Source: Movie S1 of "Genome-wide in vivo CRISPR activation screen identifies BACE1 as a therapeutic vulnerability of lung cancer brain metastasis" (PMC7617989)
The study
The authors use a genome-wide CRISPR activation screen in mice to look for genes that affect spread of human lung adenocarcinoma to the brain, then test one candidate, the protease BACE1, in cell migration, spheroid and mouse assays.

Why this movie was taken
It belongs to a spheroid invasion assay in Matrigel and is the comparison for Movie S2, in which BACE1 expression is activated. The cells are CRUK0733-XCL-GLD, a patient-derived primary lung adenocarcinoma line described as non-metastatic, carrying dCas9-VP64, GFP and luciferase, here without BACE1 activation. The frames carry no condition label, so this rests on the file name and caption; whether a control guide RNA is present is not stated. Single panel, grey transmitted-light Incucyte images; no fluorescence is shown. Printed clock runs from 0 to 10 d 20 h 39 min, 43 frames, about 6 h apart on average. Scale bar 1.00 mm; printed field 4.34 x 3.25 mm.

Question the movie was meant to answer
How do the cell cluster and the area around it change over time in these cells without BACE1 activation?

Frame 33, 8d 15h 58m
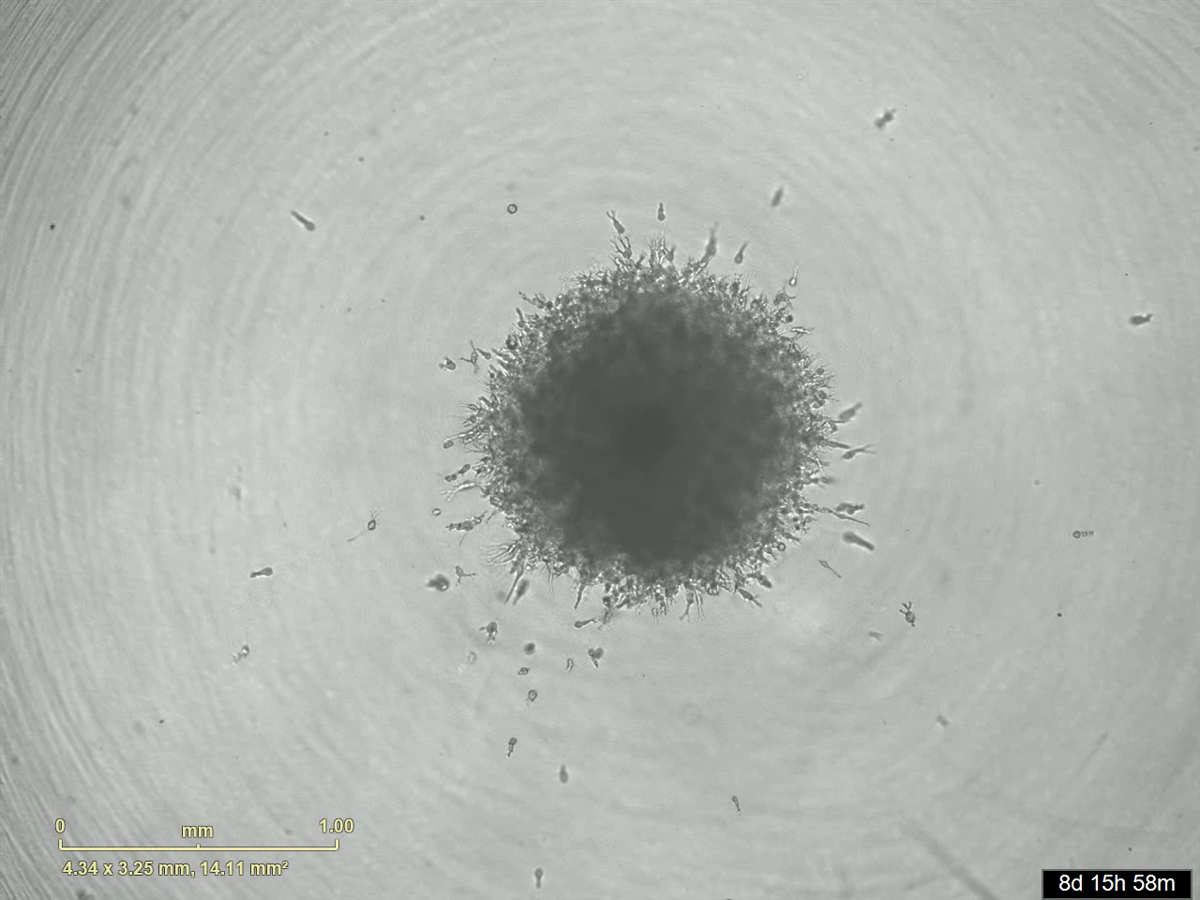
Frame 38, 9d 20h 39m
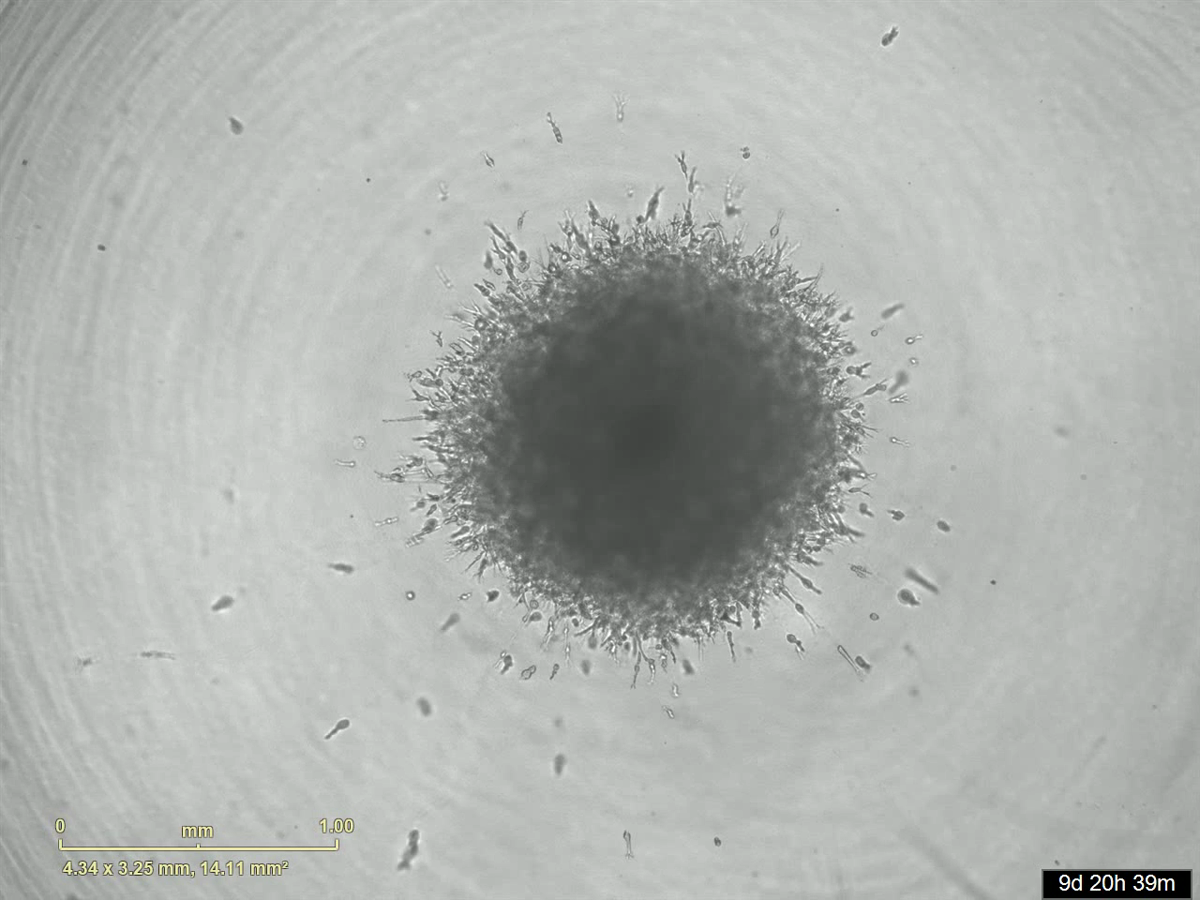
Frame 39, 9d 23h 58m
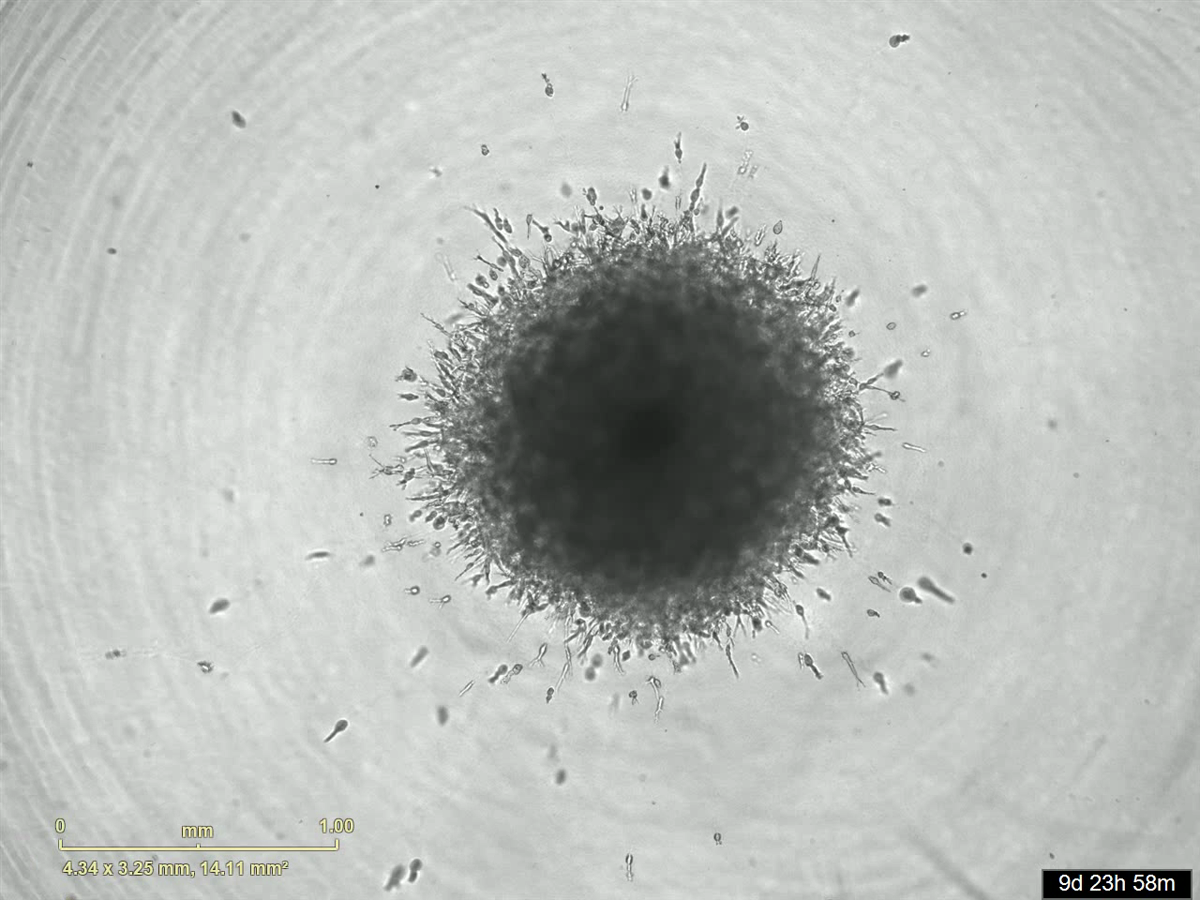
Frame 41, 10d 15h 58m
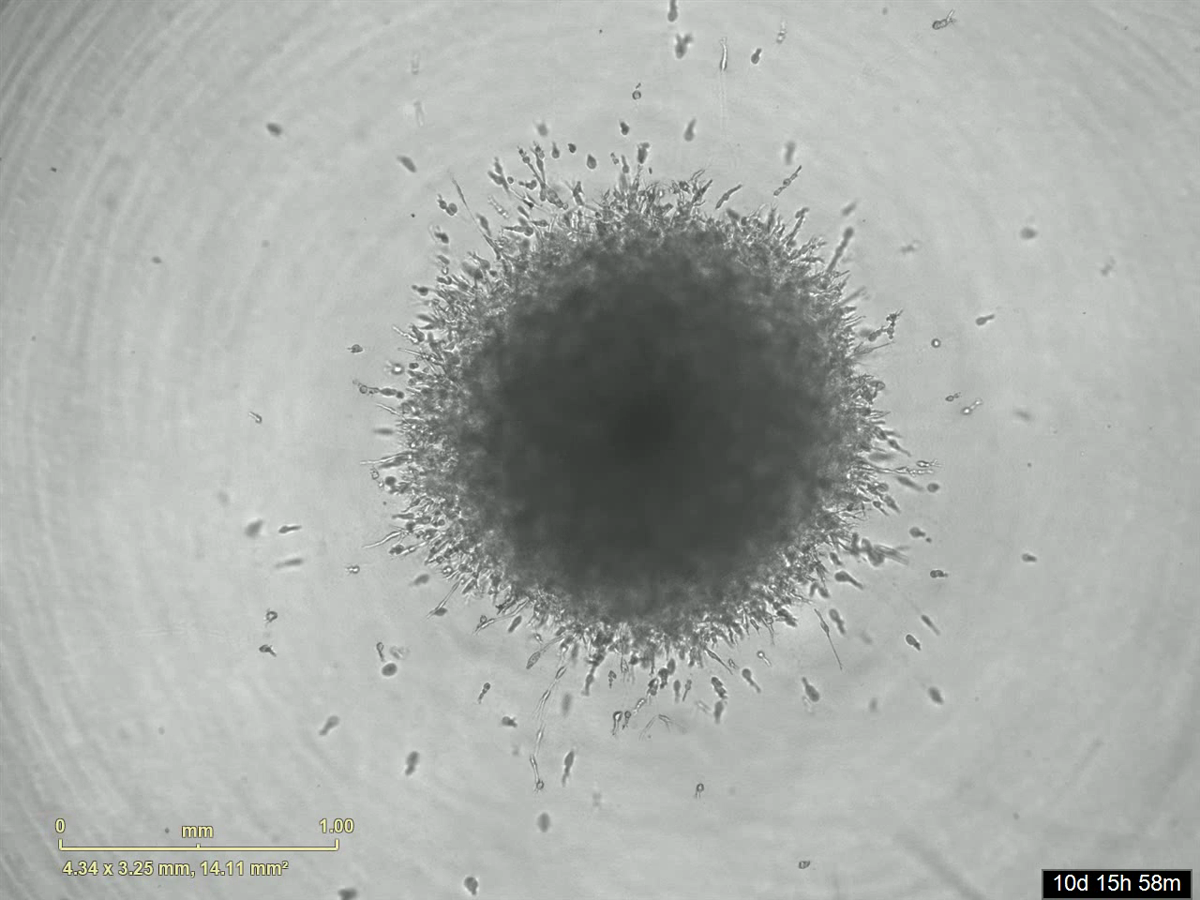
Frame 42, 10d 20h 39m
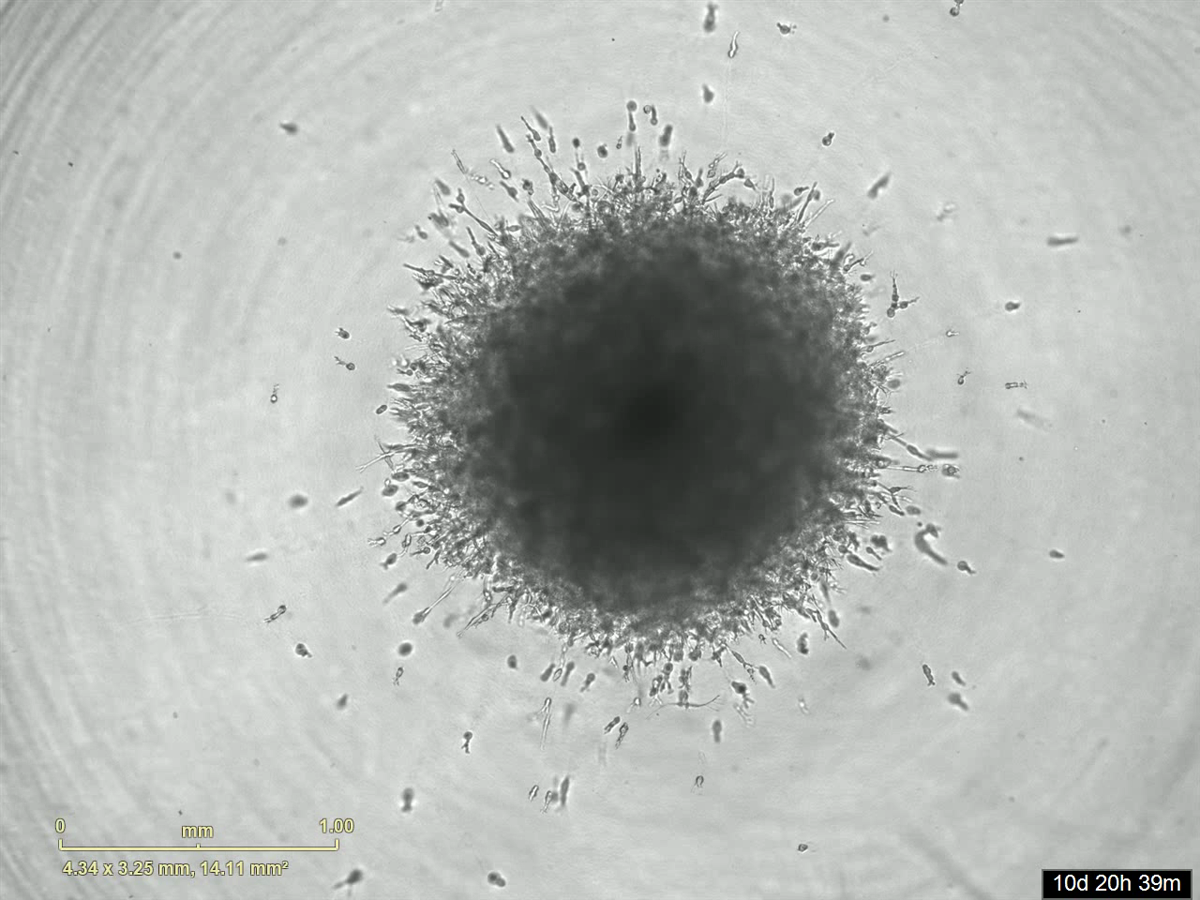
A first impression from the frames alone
Far escaped cells stall or turn back at a similar distance from the spheroid. Seen: one cell moves outward until about 8d 16h to 8d 21h, then returns. A second moves outward until about 10d 8h, then turns inward. A third stops near 9d 16h to 10d 0h, then slides slowly inward. A fourth, of less certain identity, hovers at a slightly shorter range. By eye on the contact sheets, the three turning points lie about 1.8 to 1.9 mm from the spheroid centre although they occur on different days. Inference: there may be a maximum range, set by a gel boundary or the curved well floor, by a decaying soluble cue from the spheroid, or by the distance at which outward crawling is balanced by inward gel drift. The third cell's slow return resembles debris drift, whereas the first returns clearly faster, so two mechanisms may coexist. The notes report the reversals but not the shared range. Caveat: the field edge is close on some bearings, so cells that went farther may have left view.

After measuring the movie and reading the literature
Escaped cells turn back, but no shared limit
Four of six tracked cancer cells that escaped a spheroid stopped or turned back, but at scattered distances (1.75 to 2.2 mm), and one of the four was simply carried inward by gel that was itself moving, so the movie does not show a common maximum range.

Some lung cancer cells that escape this spheroid stop, or come back. Do they do so at one common distance, as if held by a limit? The movie does not show that. The decisive test, whole-well tracking at short intervals in several control wells, cannot be run here; the answer rests on six cells in one well.

Four of the six stop or return (projection). One turns at 1.82 mm on day 8.7 and comes home fast. One reaches 1.87 mm on day 10 and slides back. One, of less certain identity, peaks at 1.76 mm. These three are what the first reader saw, and their similar distances are real. But the fourth goes to 2.20 mm before turning. A fifth is moving outward at 1.96 mm when it reaches the picture edge, and a sixth is still outbound at 1.89 mm at the end. Shifting the assumed centre can tighten the trio to within 0.14 mm, but never brings in the fourth. With activated BACE1, up to 28 objects lie beyond 1.9 mm, though that is another condition. Only 69% of bearings at 1.85 mm are in the picture, which favours turns just inside its border.

The gel moves as well. Nine debris specks all travel toward the spheroid, median 7.6 um/h, and specks beside the returning cells move at 8-11 um/h. After subtracting this local motion, the upper-left cell stands still: it is carried. The right-hand and far lower-left cells still move inward at about 22 um/h: they truly reversed. So the first reader's idea of two processes is supported, in one and two cells respectively. Why cells turn, and what pulls the gel, is untested.

A gel edge is unlikely, since the Methods describe dilute Matrigel in a U-bottom well. A soluble cue of fixed range fits the trio but not the others. Drift has no clear peak near 1.85 mm that would balance crawling there.

In one case, two cells, perhaps sisters, return along the faint track left on the way out. With gaps of 3-8 hours this is an anecdote.

The paper plots only invaded area; fig. S3 has no spheroid tracks. Inward matrix motion around spheroids is known, and cells reversing over their own path are known on patterned lines. I found no paper on a fixed range. The returns are real; the shared limit is not shown.

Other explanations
1. Gel edge or wall as boundary, about 3%. Methods add Matrigel to 17.5% in a U-bottom well, with no gel droplet; E, F and S2 cells go past the distance. The edge itself was not imaged.
2. Soluble cue with a fixed range, about 7%. The three clustered turns are for it; E and F and growth of the spheroid (radius 0.58 to 0.74 mm, frames 33-39) are against. No cue was measured. A weak gradient that biases turning is not excluded.
3. Crawling balanced by drift at one radius, about 4%. Drift is 5-10.5 um/h at 1.1-2.4 mm with no clear peak near 1.85 mm, below most crawling speeds of 10-40 um/h. Drift does account for C's return.
4. Curved floor or projection, about 5% as main cause. Cells going up a wall look slower and blur; A and C do blur. No depth data.
5. Tracking swaps: possible for D and for A at frames 35-36. They would weaken, not rescue, the shared limit.
6. Field-edge selection: real contributor, not a full cause; 31% of bearings at 1.85 mm are outside the field.

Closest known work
PMC13768457 (opened), nearest for the drift: MDA-MB-231 spheroids in basement membrane extract pull matrix landmarks inward, mean 2.9 um/h, and 47 um/h in weaker matrix. Same: inward matrix motion, rate between those values here. Differs: other cells, early times, no far-cell returns in the passages read.
PMC11069407 (opened): glioblastoma spheroids contract far-field collagen before invasion. Differs: collagen, early.
PMC8257581 (opened), nearest for the returns: single MDCK cells on patterned lines run back and forth over ground they have visited and reverse at its edge, amplitudes up to 500 um. Same: reversal and return over the own path. Differs: 1D/2D epithelial cells; reversal radius is set by history, not by distance from a source.
PMC4872764 (opened): cells in 3D collagen make microtracks and divide along their long axis. Differs: no joint return in the passages read.
No fixed maximum range found (search). Left as new: only one lineage returning along its track from a spheroid in Matrigel.

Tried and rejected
Stage drift as cause of inward motion: rejected, plate marks shift at most about 15 px over the window and differently on each side. First radial blob counts counted plate marks beyond 2 mm; repeated with static marks masked, which recovers E and F in the main movie; remaining main-movie objects at x<165, y<250 are debris. One median drift for all cells gave larger active speeds for A (-33 um/h at peak) than the local correction (-23 mean), so the local values are used. Gel-frame plot did not bring the turning points together, but it uses each track's own start as zero and is weak evidence.

